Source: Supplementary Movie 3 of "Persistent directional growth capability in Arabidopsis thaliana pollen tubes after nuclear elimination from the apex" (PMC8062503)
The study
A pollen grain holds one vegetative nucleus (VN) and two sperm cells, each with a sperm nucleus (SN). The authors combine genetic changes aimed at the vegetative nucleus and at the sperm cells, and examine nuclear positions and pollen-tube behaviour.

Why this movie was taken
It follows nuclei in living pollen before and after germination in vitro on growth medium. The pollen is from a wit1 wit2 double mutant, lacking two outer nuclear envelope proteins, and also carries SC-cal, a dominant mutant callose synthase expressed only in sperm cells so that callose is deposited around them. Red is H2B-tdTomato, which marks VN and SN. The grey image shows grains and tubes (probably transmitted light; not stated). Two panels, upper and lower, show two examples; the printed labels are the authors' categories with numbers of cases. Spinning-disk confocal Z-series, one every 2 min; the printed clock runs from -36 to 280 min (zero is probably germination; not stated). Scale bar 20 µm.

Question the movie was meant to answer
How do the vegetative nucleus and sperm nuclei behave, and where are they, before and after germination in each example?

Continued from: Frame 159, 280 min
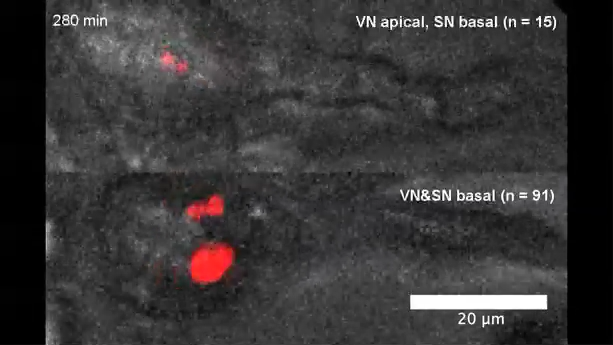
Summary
Each vegetative cell builds its tube by tip growth while cytoplasmic streaming or motors, on actin or microtubules, move the nuclei it contains. Before germination (-36 to -4 min), the vegetative nucleus and paired sperm nuclei already shift within each grain. Both grains germinate at about 0-4 min and elongate rapidly after 16 min, with tips leaving view by 38 min before any nucleus enters. This delay is not itself a defect: in wild type, the vegetative nucleus enters when the tube averages 56 µm [PMC11211427], and the upper tube was only about 45 µm at 36 min.

In the upper grain, a chromatin thread enters the tube by 44 min. The vegetative nucleus repeatedly advances and slips back, passes the neck between 74 and 76 min, and leaves view by 86 min. Its sperm nuclei stay behind. In the lower grain, the vegetative nucleus extends a thread at 50-52 min, but this withdraws from the tube by 60 min and is reabsorbed by 66 min. All three nuclei then keep moving within the grain to 280 min. Loss of WIT1 and WIT2 therefore does not abolish vegetative-nucleus movement, while callose probably helps retain the sperm cells.

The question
The movie answers clearly for position and partly for mechanism. Before germination, all nuclei lie inside the grains (-36 min). They remain there during early tube growth (32 min). Afterwards, the upper vegetative nucleus stretches into the tube (64 min) and is gone by 92 min, while its sperm nuclei stay in the grain to 280 min: "VN apical, SN basal". In the lower grain, all three nuclei remain basal at 92 and 280 min, despite the brief thread: "VN&SN basal", the commoner printed class (91 versus 15). This movie has no wild-type or single-mutant grain, so it cannot separate the effects of WIT loss and callose. In the paper's movies of SC-cal without a stated wit mutation, the sperm nuclei do lie inside the tube, but fall about 20-60 µm behind the vegetative nucleus; those tubes grew through a pistil first, so the comparison is loose, but callose alone need not keep sperm in the grain. Later tube growth and the upper vegetative nucleus's final position lie out of view.

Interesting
First, the vegetative nucleus enters front-first as a thin, refillable thread. The fronts advance at 7-11 µm/min, against about 2 µm/min for the upper tip, suggesting a WIT-independent pull or streaming. In other work, actomyosin streaming drives the nucleus's to-and-fro motion and microtubules with kinesins steady it; removing microtubules enlarges the swings [PMC11211427], much like those here, so weaker anchoring is a plausible reading. I am confident of the stretching, less so of its cause. Imaging the envelope with actin and microtubule markers, plus latrunculin, oryzalin and myosin or kinesin mutants, would test this.

Second, the lower vegetative nucleus recoils and becomes compact again (52-66 min). Entry may require force to persist until the nuclear body clears the neck. This is tentative, from one failure and one success; counting attempts across many grains, with neck width and nuclear stiffness varied, would test it.

Third, the sperm nuclei usually remain paired and mobile, covering 11 µm in 2 min at 226-228 min, while their gap to the vegetative nucleus ranges from near contact to more than 20 µm. The sperm-sperm bond probably survives, while any link to the vegetative nucleus is long, slack or absent. The authors state that losing WIT1 and WIT2 greatly reduces the separation SC-cal causes, so a slack link is not excluded. I am moderately sure of the pairing, less of the link; sperm-membrane and callose labelling, compared with *wit1 wit2* lacking SC-cal, would test it.

